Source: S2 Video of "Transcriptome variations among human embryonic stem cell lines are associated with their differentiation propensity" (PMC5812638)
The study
The authors compare gene expression in four human embryonic stem cell lines (H7, HUES1, HUES8 and HUES9) by RNA-seq, and put the lines through neural and cardiac differentiation protocols in culture.

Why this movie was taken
It is one of four example movies, one per line, of cultures taken through the cardiac protocol; this one is HUES1. Cells on Matrigel were treated with CHIR99021 for 48 h, then with IWP2 for 2 days, in RPMI/B27 without insulin, and moved to RPMI/B27 at day 7; cells were collected for analysis at day 15. The day of filming is not stated. Single panel, apparently transmitted light, with no fluorescent marker described, so colour and darkness do not report any molecule. No clock, frame interval or scale bar is given. The file has 917 frames, of which only about 428 are distinct, so many frames are repeats.

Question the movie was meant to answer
Does any part of the HUES1-derived culture move on its own after the cardiac protocol, and if so, where and with what pattern in time?

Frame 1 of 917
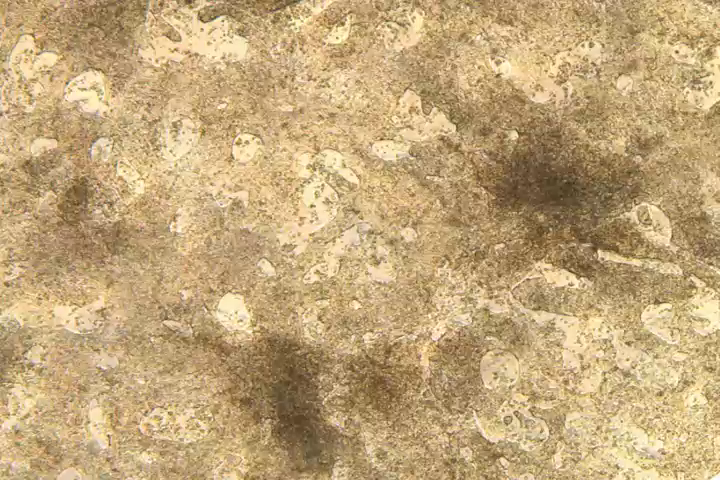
The HUES1 culture has grown into a dense, probably multilayered sheet in which contractile heart muscle may have formed. CHIR99021 switches on Wnt signalling by inhibiting GSK3, pushing pluripotent cells toward mesoderm; IWP2 then blocks Wnt secretion, which in other work steers that mesoderm toward cardiac fate. Such protocols usually leave cardiomyocytes mixed with stromal and other cells.

Immature human cardiomyocytes can pace themselves: their membrane drifts to threshold, calcium enters and triggers further release from internal stores, and myosin pulls on actin in the sarcomeres. Gap junctions carry the excitation between neighbours, so a connected patch shortens together and tugs on passive tissue around it. The movie tests whether any region does this unprompted, and whether it does so rhythmically.

At this moment the cells form a nearly continuous sheet, piled into a few thick mounds and ridges that block the most light. Rounded or lobed gaps interrupt it, where the tissue is thin or absent; the small dark specks in them are probably dead cells or debris. Narrow strands border some gaps and may be under tension. Thickness does not identify muscle, and one still frame cannot show whether any cells are contracting or resting.

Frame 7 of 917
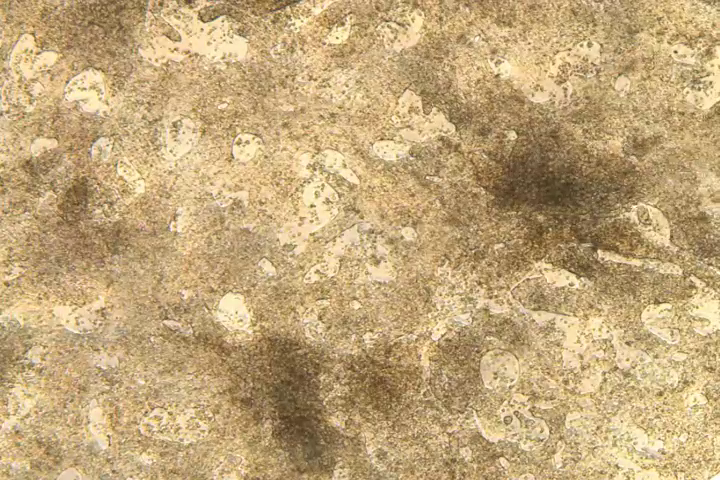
The HUES1 sheet is already contracting. Tissue on the outer side of the right-hand mound is drawn toward the mound by about 0.6% of the field's width within six file frames, and the round gap above the mound moves the same way by about half as much. The mound's inner flank shortens while its outer side is stretched, so the pull is local and not drift of the dish. Far from it, the lower mound and the sparse tissue below the right-hand mound hold nearly still.

A pull this quick and this local suits cardiomyocytes: calcium rises, myosin shortens the sarcomeres, and junctions hand the force to neighbours that have not yet contracted and are stretched. Slow tension from non-muscle cells would hardly move tissue so far in so few frames, although the frame interval is unknown. No recoil has occurred yet, so this stretch shows the pull and not a complete beat.

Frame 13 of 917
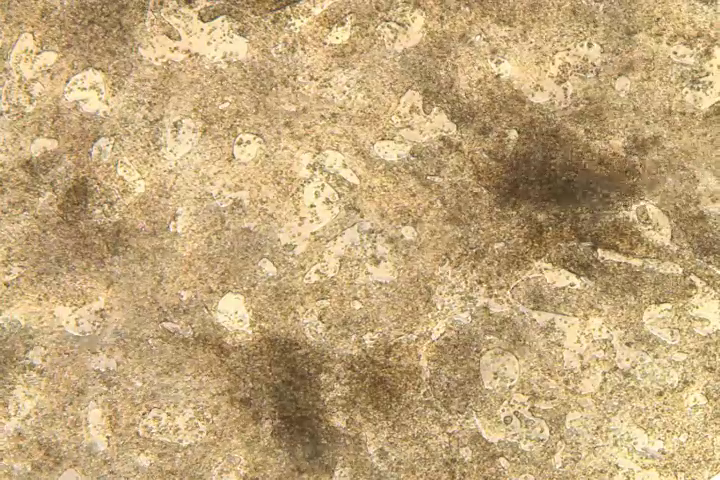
The pull beside the right-hand mound reaches its peak and starts to let go, while a second region begins to contract. The outer tissue is farthest in at about frames 9-11 and is moving back by frame 13, as shortening passes from the mound's inner flank into its core. Over the same frames, gaps in the far corner of the culture, beyond the lower mound, are pulled outward toward that corner by about 0.3% of the field's width. The lower mound between them has barely moved.

The far corner therefore shortens while the outer tissue by the right-hand mound begins its recoil, so the muscle does not contract all at once. Either excitation reaches the regions at different times or separate pacemakers drive them; this interval cannot tell which. The release fits calcium being pumped back into stores and extruded, so that myosin detaches and stretched tissue springs back. The smooth patch within the mound is compression and does not mark the contracting cells.

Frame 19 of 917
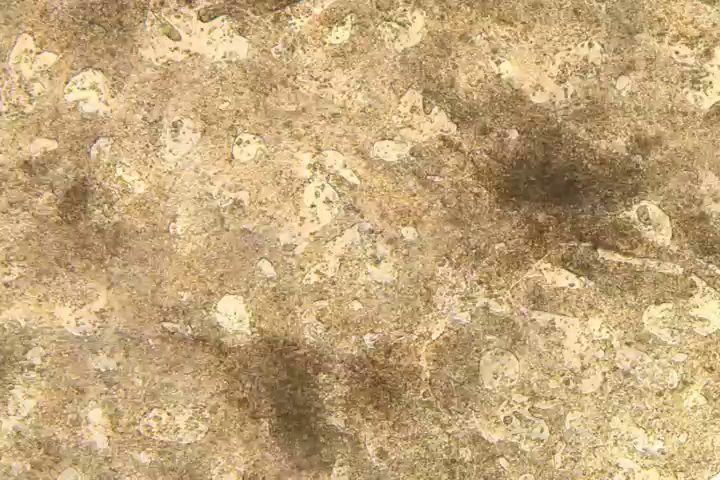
The HUES1 sheet relaxes at one end and contracts at the other. The tissue outside the right-hand mound springs back to its resting place, which completes a pull and recoil. Shortening in the far corner now spreads inward, and the lower mound is dragged toward it by nearly 0.4% of the field's width. The gaps in the sparse tissue between the two mounds scarcely shift, so neither drift nor focus explains this.

The lower mound moves after the far corner has begun to shorten, and toward it, so at first it is probably being towed by muscle outside it. Spread from corner to mound would fit excitation passing between cardiomyocytes through gap junctions, although passive transmission of force could give part of the delay. On the other side, elastic matrix and cell junctions probably restore the relaxed tissue. The abrupt culture-wide change in grain near frame 15 is a video refresh and plays no part in the motion.

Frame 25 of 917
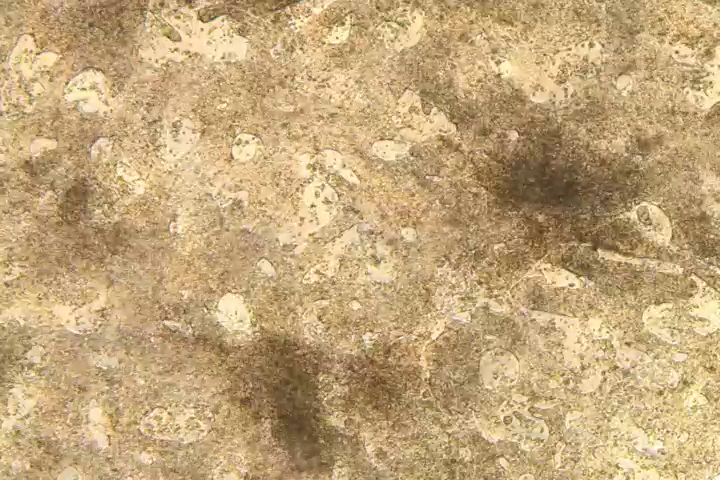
The lower mound now contracts and begins to recoil while the tissue outside the right-hand mound rests. The lower mound stays displaced toward the far corner until about frame 21, then moves more than halfway back by frame 25, and its own tissue is compacted as it does so. The far corner is relaxing by then. Outside the right-hand mound the cells hold a steady position, the pause between beats, when cytosolic calcium would be low and the membranes recovering.

The sequence of far corner, neighbouring tissue, then lower mound fits contraction travelling across a connected muscle sheet, each patch relaxing as the next shortens. The layout at frame 25 is close to that at frame 1, so about one full cycle has passed in some 24 file frames. The sparse tissue below the right-hand mound takes no part. Without a frame interval the cycle cannot be turned into a beat rate.

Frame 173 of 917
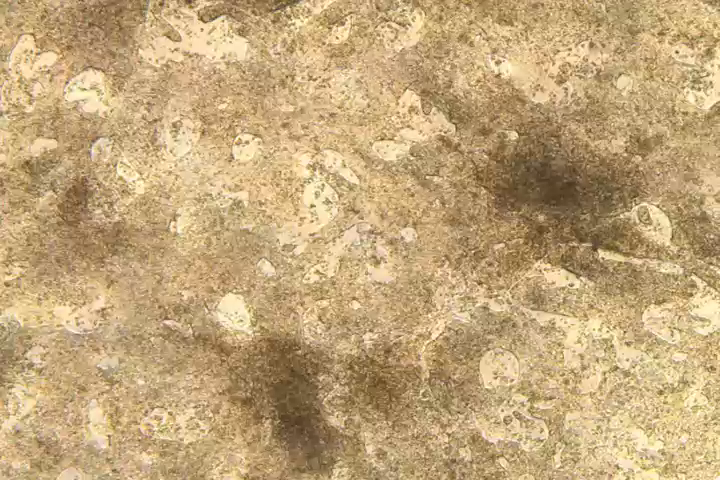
The HUES1 culture completes another beat, the sixth since frame 25, and it involves much more than the right-hand mound. Tissue outside that mound is pulled toward it by about 0.6% of the field's width between frames 149 and 155 and returns by about frame 165. The far corner contracts at nearly the same time, and the lower mound is towed and then compacted about ten frames later, returning by frame 173. The sparse tissue below the right-hand mound stays still.

The pull takes about six frames and the release about ten. That asymmetry fits coupled cardiomyocytes in which calcium rises quickly, while its slower removal, with elastic recoil, paces relaxation. Beats have recurred about every 24 file frames, so self-pacing is now much more likely than slow tension from non-muscle cells. The resting layout matches frame 25, so repeated loading has caused no visible rearrangement. The oval gap below the mound hardly moves and is a poor gauge of the beat.

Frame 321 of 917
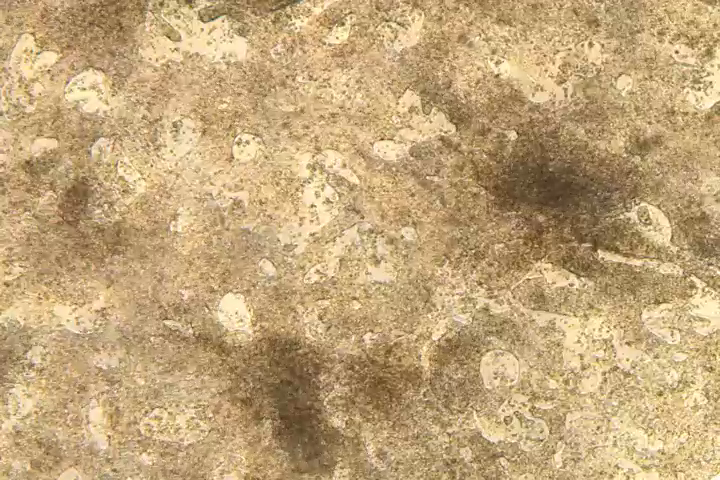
The HUES1 sheet keeps beating, with six more cycles since frame 173 at the same spacing of about 24 file frames. In this one the tissue outside the right-hand mound is farthest in at about frame 303 and has recoiled by frame 309, just as the lower mound reaches its own greatest displacement. By frame 321 the small gap beside the right-hand mound is already moving again as the next beat arrives.

The two mounds keep the same order and delay as before. A fixed delay fits one excitation reaching both through coupled muscle; independent pacemakers would be expected to slip against each other. In each patch, the arriving depolarization would let calcium in, and myosin would let go as calcium is cleared.

The oval gap and the gaps in the still tissue make a small late shift that does not follow the beat and is probably a video effect. The sheet has not torn, compacted or detached, so junctions, matrix and Matrigel adhesion still restore it after each pull.

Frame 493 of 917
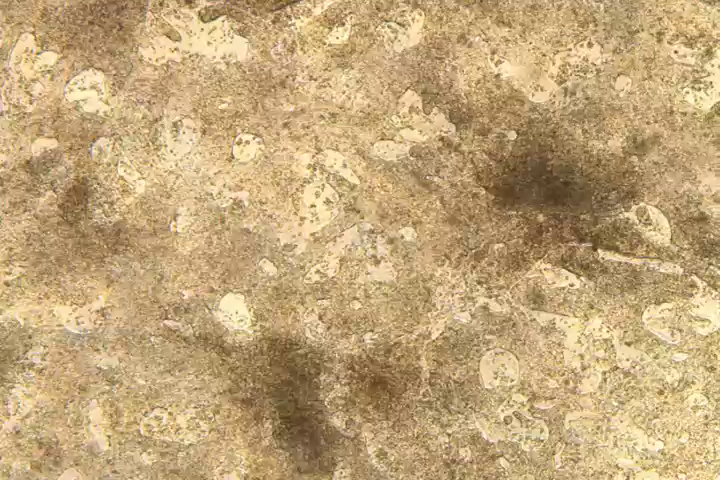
The HUES1 culture has made seven more beats since frame 321, and the tissue outside the right-hand mound spends more of each cycle displaced than at rest. Here it is farthest in at frame 471, is back in place by about frame 481, holds for roughly ten frames, and is already being pulled again by frame 493. The displacement, about 0.7% of the field's width, is as large as at the start, so the muscle shows no sign of fatigue.

The far corner contracts at frames 471-473, and the lower mound follows at about 479-481. A short rest suggests that the next excitation arrives soon after calcium has been cleared and the membrane has recovered, although displacement also includes passive towing and does not time the calcium signal. The sparse tissue below the right-hand mound still does not move. The resting positions of the gaps are unchanged, so the sheet recoils elastically after every beat.

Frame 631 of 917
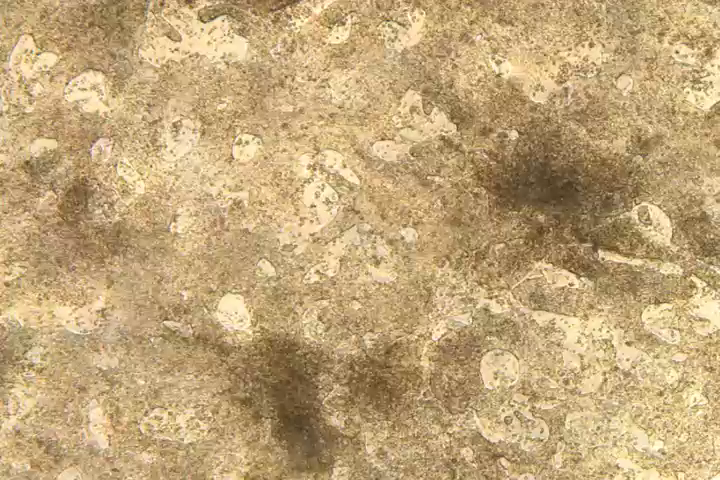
The HUES1 culture makes another clear beat, the sixth since frame 493. The small gap at the right-hand mound shifts first, at about frames 611-613. The tissue outside the mound is then drawn in, farthest at frame 615, as shortening passes through the mound from its inner flank to its outer side. It is back at rest by about frame 623. The far corner contracts at 615-619, and the lower mound reaches its greatest displacement at 625, when the right-hand side has already relaxed.

Movement through the mound in order, and not all at once, fits a front of excitation crossing it from the inner side, each group of cardiomyocytes shortening as calcium is released and stretching the group ahead. The abrupt change in the mound's grain is compression, but displacement of the surrounding tissue is real. The unchanged resting layout shows no progressive compaction or detachment, and the still region remains still.

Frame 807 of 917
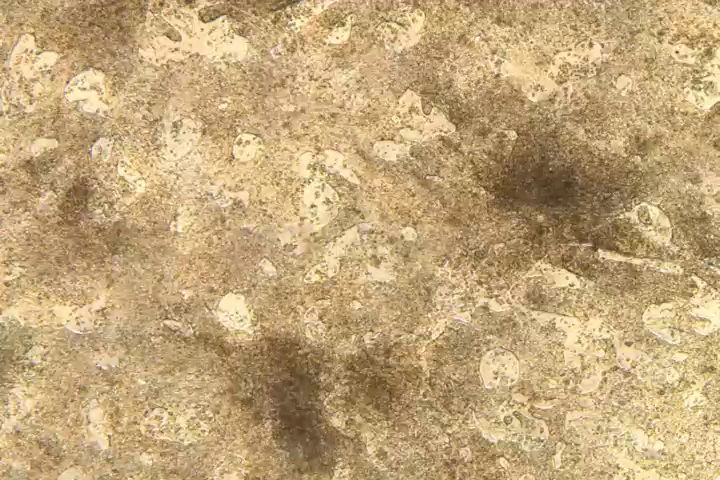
The HUES1 culture is still beating at full strength, with seven more cycles since frame 631. The tissue outside the right-hand mound is farthest in at about frame 787 and recoils by about 795, when the lower mound is near its greatest displacement. By frame 807 the small gap at the right-hand mound is shifting again at the start of another beat. The oval gap below the mound stays put, so it lies at or beyond the edge of the moving tissue.

Both mounds take part, one after the other, in the order and with the delay seen before. The stable timing fits one source driving the coupled sheet. An unchanging displacement, about 0.7% of the field's width, suggests that calcium release and the number of contracting cells vary little between beats. The sparse tissue below the right-hand mound is not drawn in, whether because it lacks muscle, is not excited, or is held firmly by the matrix. The gap layout again shows elastic recoil without lasting change.

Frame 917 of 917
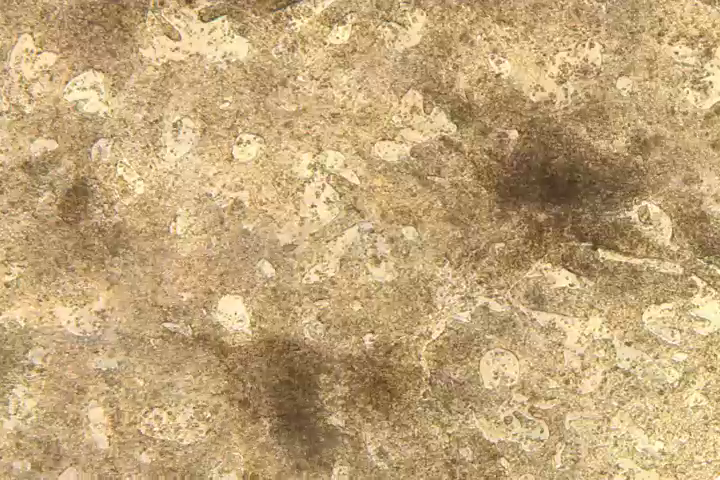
The HUES1 culture is still beating when the movie ends, five cycles after frame 807. In the last one the tissue outside the right-hand mound is pulled in to its limit at frame 909 and is back at rest by frame 917. The far corner contracts at the same time, and the lower mound is at its greatest displacement in the final frame, so the film stops partway through the beat.

The pattern is therefore rhythmic and spread over most of the sheet, with contraction reaching different parts in a fixed order. Coupled, self-paced cardiomyocytes are the best explanation, although no marker identifies them and the pacemaker is not visible. Allowing for the phase of the beat, the gap layout is unchanged, so the sheet has neither compacted nor detached under about 38 beats. The sparse tissue below the right-hand mound has stayed still to the end. The culture-wide grain changes are compression and do not follow this rhythm.

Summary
The HUES1 culture beats rhythmically across most of the field, in a wave. All moving regions share one rhythm: 38 beats from frame 1 to 917, spaced 24.3 ± 0.7 file frames apart, with no pause and steady strength. Shortening starts in the corner beyond the lower mound, spreads to the lower mound about 8 frames later, reaches the inner flank of the right-hand mound after about 16, its core after about 22 and its outer margin after about 24. This order holds from early to late beats. Each contracting patch stretches or tows its neighbours, then recoils.

The largest movement, outside the right-hand mound, is about 0.7% of the field's width; the mound's core changes local area by roughly 10% per beat. Sparse tissue below the right-hand mound, about a fifth of the field, does not follow the beat. Coupled cardiomyocytes, shortening as calcium rises and relaxing as it is cleared, are the best explanation. The resting gap layout is unchanged, so the beating caused no visible tearing, compaction or detachment.

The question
Yes. Much of the HUES1 culture moves rhythmically with no stimulation described: both mounds, the far corner and the tissue joining them. Opposed directions, fixed delays between regions and a quiet region in the same frames rule out dish drift. Compression refresh recurs every 14 frames and cannot make a 24-frame rhythm. No beat rate follows without a frame interval. The movie does not identify the cells, and mechanical order is only a guide to electrical order: in human iPSC-derived sheets excitation spread one way while contraction began at several sites (PMC7511828).

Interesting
1. The wave needs about one whole beat interval to reach the outer margin of the right-hand mound, so a new beat starts in the far corner as the last is still leaving. Day-18 human embryonic stem cell-derived sheets conducted at about 35 mm/s (PMC5339708), fast enough to cross a field a few millimetres wide in about a tenth of a second. Unless this culture beats several times a second, its conduction is probably slower or its path winding. The delay is firm, the cause a guess. Timed voltage or calcium mapping with a scale, and connexin 43 staining, would test it.

2. Waves always enter from the same corner. A pacemaker at or outside that corner is the simplest source. A circulating wave with part of its loop out of view is possible: waves can circulate in rings of human iPSC-derived cardiomyocytes (PMC7031392), and rotors could be induced in human embryonic stem cell-derived atrial sheets (PMC5509676). No closed loop is seen here. A wider view would show the source; a timed extra stimulus might stop re-entry but only reset a pacemaker, and ivabradine could test whether pacemaker current sets the rate.

3. The quiet region has a fairly sharp border with beating tissue. It may lack muscle, be electrically uncoupled, or be held by stiff attachment. Calcium imaging separates silent from merely unmoved cells; troponin T staining would show whether muscle is present.

4. A small patch at the outer edge of the tissue beyond the right-hand mound darkens from about frame 400 while beating continues. Overall brightness changes by less than 1%, so lighting drift is unlikely. Slow creep, thickening or local focus could explain it; confidence is low. Timed z-stacks, with and without blebbistatin, would test this.

